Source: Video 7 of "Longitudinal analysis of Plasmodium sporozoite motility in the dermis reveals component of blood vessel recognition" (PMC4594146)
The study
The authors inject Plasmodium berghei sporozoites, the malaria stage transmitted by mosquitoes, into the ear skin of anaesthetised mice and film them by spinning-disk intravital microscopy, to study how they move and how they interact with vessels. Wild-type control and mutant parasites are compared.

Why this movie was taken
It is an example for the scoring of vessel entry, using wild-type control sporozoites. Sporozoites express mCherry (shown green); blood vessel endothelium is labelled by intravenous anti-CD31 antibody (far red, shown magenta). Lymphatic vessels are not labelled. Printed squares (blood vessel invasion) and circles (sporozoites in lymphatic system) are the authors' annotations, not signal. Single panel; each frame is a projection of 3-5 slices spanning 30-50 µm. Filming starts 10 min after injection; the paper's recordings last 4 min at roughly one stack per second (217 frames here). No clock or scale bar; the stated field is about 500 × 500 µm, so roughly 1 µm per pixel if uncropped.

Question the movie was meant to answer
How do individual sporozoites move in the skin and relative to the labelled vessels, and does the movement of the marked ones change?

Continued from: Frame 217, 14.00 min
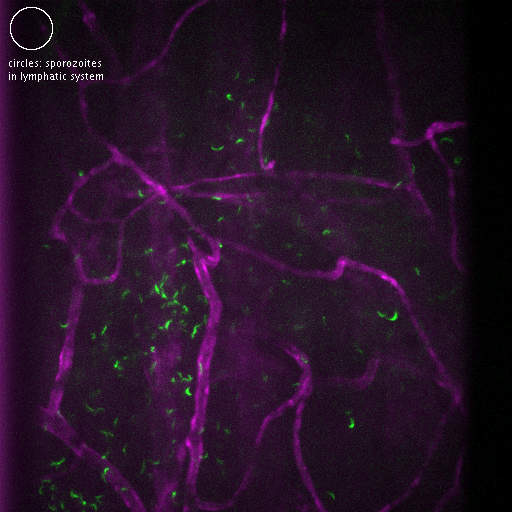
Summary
Sporozoites injected into mouse ear dermis glide on their own motor, and to reach the liver they must find and breach a blood vessel. From 10.00 min, most moving parasites wound, circled or glided at roughly 1-4 µm/s, while many in the dense cluster changed place little. Vessel contact was frequent and mostly reversible: one sporozoite left the large vessel at 12.22 min, looped back by 12.33 min and apparently crossed over or under it by 12.48 min. The first parasite scored as invading stayed almost still, then slipped about 10 µm lengthwise within a second and vanished at 10.26 min. The second turned on the large vessel for about a minute from 11.78 min, aligned with it by 12.72 min, then jumped some 12 µm along it at about 10 µm/s. A dim rod just beyond it, possibly the same cell, was swept away at 12.94 min as copies strung over some 50 µm. Parasites scored as lymphatic took a different course. The lower one passed over or under the large vessel (11.59-11.78 min) and sped up from about 0.2 to 5 µm/s by 12.78 min. The upper one, circled from 11.81 min, briefly reached 5 µm/s by 12.00 min, then slowed and stayed visible to the end. Until 14.00 min other sporozoites kept circling and touching walls.

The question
The movie largely answers it. Sporozoites clearly move individually: they glide, turn tightly, and linger at, follow, cross or leave vessels (10.80-14.00 min). The marked parasites do change. Both boxed ones go from held at the endothelium to sudden lengthwise acceleration and loss (10.26; 12.74-12.94 min), the accepted sign of blood entry (PMC8033530). The crossing itself is not resolved, and the identity of the rod swept away at 12.94 min is inferred. The circled parasites drift in one direction, often broadside to their axis (10.30-12.78 min), which favours lymph carriage. However, sideward drift at low speed is itself what scorers look for (PMC8033530), and lymphatics are unlabelled, so their location remains the authors' judgement.

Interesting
1. The two lymphatic parasites had opposite speed histories: the lower accelerated while the upper nearly stopped. Weak, local or pulsing lymph may carry cells that are still motile. I am moderately confident of mixed transport, but not of its cause. Labelling LYVE-1, adding tracer beads and comparing live with immobilised sporozoites would separate flow from motility.

2. The second boxed parasite turned at one site for about a minute before accelerating, and may then have paused for some ten seconds inside the vessel before flow took it. Entry could have two steps, crossing and release. My confidence is low, because neighbours also turned at walls without entering and the paused rod may be another cell. Fast, thin optical sections with a plasma label would show when it enters the lumen; mutants defective in cell traversal would test whether crossing sets the first delay.

3. One dermal sporozoite circled, about seven seconds per turn, in one place for about a minute and a half (about 11.9-13.46 min), then its loop shifted about two body lengths by 13.96 min. Imperfect circles may let a parasite switch between local and wider search. I am fairly confident of the shift, less so that one cell filled the place throughout. Sparse labelling with 3D tracking, alongside collagen imaging, could test whether tissue structure sets the drift.

